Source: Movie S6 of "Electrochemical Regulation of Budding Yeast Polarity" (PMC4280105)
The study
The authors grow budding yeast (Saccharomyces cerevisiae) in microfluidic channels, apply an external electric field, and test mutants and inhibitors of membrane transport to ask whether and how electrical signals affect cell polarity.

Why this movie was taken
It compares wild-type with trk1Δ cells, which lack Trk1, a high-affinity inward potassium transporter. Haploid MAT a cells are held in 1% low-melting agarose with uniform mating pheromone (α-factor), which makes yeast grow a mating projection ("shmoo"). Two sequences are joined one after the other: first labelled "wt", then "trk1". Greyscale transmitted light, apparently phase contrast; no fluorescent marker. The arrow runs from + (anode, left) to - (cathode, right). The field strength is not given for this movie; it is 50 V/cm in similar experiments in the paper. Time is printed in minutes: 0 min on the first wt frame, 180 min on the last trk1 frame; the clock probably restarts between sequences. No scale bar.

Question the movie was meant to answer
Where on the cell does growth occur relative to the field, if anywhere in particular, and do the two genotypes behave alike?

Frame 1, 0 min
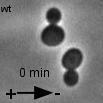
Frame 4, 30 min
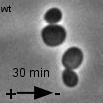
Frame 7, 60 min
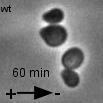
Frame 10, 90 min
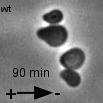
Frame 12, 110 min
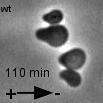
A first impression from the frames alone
The wild-type mother seems to widen toward the cathode first, then switch growth to the anode. Seen: from 0 to about 40 min the anode-facing edge hardly moves, while the cathode-facing edge advances until the cell is roughly a tenth wider. The neck to its daughter stays at about the same place. From about 50 min the pattern flips: the anode edge advances as a tip and the cathode edge nearly stops. The notes call the early phase slight swelling without a side. Inference: the cell may pass through a cathode-favouring growth state, perhaps the end of its budding-type polarity, before the pheromone-driven, Trk1-dependent anode state takes over. On that view trk1Δ cells do not invert direction but fail to make the switch. Isotropic swelling plus a small push or drift toward the cathode could look the same. The lower mother does not show it clearly.

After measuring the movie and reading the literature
Apparent cathode-first widening, clear in one cell only
One of four normal yeast cells seems to widen toward the negative electrode before growing its mating tip toward the positive one, but even swelling plus a small sideways shift can account for its cathode edge, and its neighbours mostly do not repeat it.

The needed tests, fixed beads and a wall pulse-label, do not exist in this material, so where new wall went in is untested. What can be measured does not support a cathode-first growth state.

The upper mother's edge motion is real: by 40 min its cathode side advances 1.9 px while the anode average stays at -0.1. But it is clear in only 1 of 4 wild-type cells. The lower mother shows it weakly (cathode lead 0.1-0.4 px at 20-40 min, 0.8 at 60); both daughters do the opposite. Nor does the cathode edge stop: it pauses from 50 to 80 min, then gains another 1.2 px.

Even swelling of 1.0 px plus a 1.0 px shift leaves no cathode-side excess in this cell (-0.01 px at 40 min). The same fit leaves an anode excess in both daughters (0.69 and 0.36 px), so it can detect one-sided growth. Its flat anode average hides a lower edge moving in 1.1 px and an upper edge, the future tip, moving out 1.0 px, 0.8 of it by 20 min. Anode-side shaping had probably begun early.

Several results limit this reading. For a round cell, a shift and one-sided addition look alike. The synthetic swell-plus-shift frame misses the lower-edge retraction (+0.14 against -1.14). Rotation absorbs most of it at 40 min, but its fitted angle is unstable and the cell's long axis turned only about 10 degrees; shape change may be the cause. The neck shows no net shift, within 1-2 px jitter.

In S5, 3 of 6 cells look cathode-first until a non-growing neighbour's 0.5 px drift is subtracted; then none is clearly so, though two lean that way by 0.15-0.3 px, within error. In S4, without a field, 1 of 4 cells also advances on one side. The matching wild-type movies, S2 and S3, refocus and cannot be scored.

The paper already proposes a cathodal default pathway that competes with a dominant anodal one. It reports no cathode-first phase in what I read. Its lipid marker rises on the anode side from the first minutes with pheromone (n=13), though that marker is early-anodal in budding cells too. Its Bem1 plot (n=4) has no point between 0 and 45 min.

I put swelling, a small displacement and early tip shaping at about 75%, and brief cathodal growth at about 10%. The cause of the shift and the trk1Δ part of the idea are untested.

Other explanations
1. Brief cathode-favouring growth in UM, about 0.12. For: UM edge +1.94 px; lower mother weakly the same; the paper proposes a cathodal 'secondary default' pathway in tug-of-war with the anodal one. Against: 2 of 4 cells opposite, 0 of 6 clear in S5, tip side advancing by 20 min, lipid marker anodal early (Fig 5D). Bem1 caps (rsr1Δ + α-factor, n=4) average about +0.15 at 0 min with a very wide error bar and are anodal at 45 min; nothing between is plotted (Fig 2F), so this neither shows nor excludes it.
2. Whole-field drift, about 0.03. Against: mean centre shift about 0 at 40 min. It does mimic the effect in S5.
3. Defocus, about 0.03. Against: already +1.37 at 30 min, before frames 5-6; thresholds agree.
4. Leftover budding polarity, about 0.04. Against: no cathodal bulge or bud visible; wild-type haploid buds barely follow the field.
Undecided remainder about 0.03.
The trk1Δ 'failure to switch' is untested. In the trk1Δ top cell the anode edge leads at 40 min (2.77 vs 0.25 px), opposite to the prediction, but focus/drift jumps and inconsistent background shifts make it weak.

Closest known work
Nearest: PMC4280105 (source, opened). Same: wild-type shmoos in a field; cathodal default versus dominant anodal pathway. Differs: competing pathways, not an ordered cathode-then-anode growth sequence in wild type. In budding cells it reports a time-ordered reversal, but of lipid and anode-to-cathode. Left as new: only the timing claim, which this movie does not establish.
PMC6818790 (opened, passages): mating yeast show initial clustering, an indecisive phase, then commitment; wild-type initial clusters show no neck bias. No electric field, no cell widening.
PMC9027094 (opened, one passage): review of that indecisive phase; no field.
PMC1885950 (opened, passages): Candida germ tubes emerge at the cathode; some emerging from the anodal face later turn. Different species and direction.
PMC9767377, PMC5043577: search openings only.

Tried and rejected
First edge tracker (outward from centre) failed on defocused frames; replaced. Wild-type background registration correlates with camera-fixed shading, so it was not used as a drift measure. S2 and S3 tracks jump with focus and are discarded. trk1Δ background patches disagree.
S5 drift reference is one small non-growing cell, 0.25 px steps: +0.5 px at 32 and 48 min, +0.75 at 64. At 48 min, corrected cathode vs anode: c2 1.5 vs 1.2, c3 1.15 vs 1.0 (slightly cathode-first, within that error); c0, c1, c4, c5 anode-first.
S4 mother: right +1.35, left +0.2 px at 49 min; much of it is a step at 14-21 min seen on most rays, so it may be a shift or focus step. 'No field' in S4 is from the caption and absence of an arrow.
Swelling+shift in the two daughters leaves anode excess (+0.69, +0.36 px at 40 min), so the method can detect one-sided growth. No pixel size, so no micrometres.

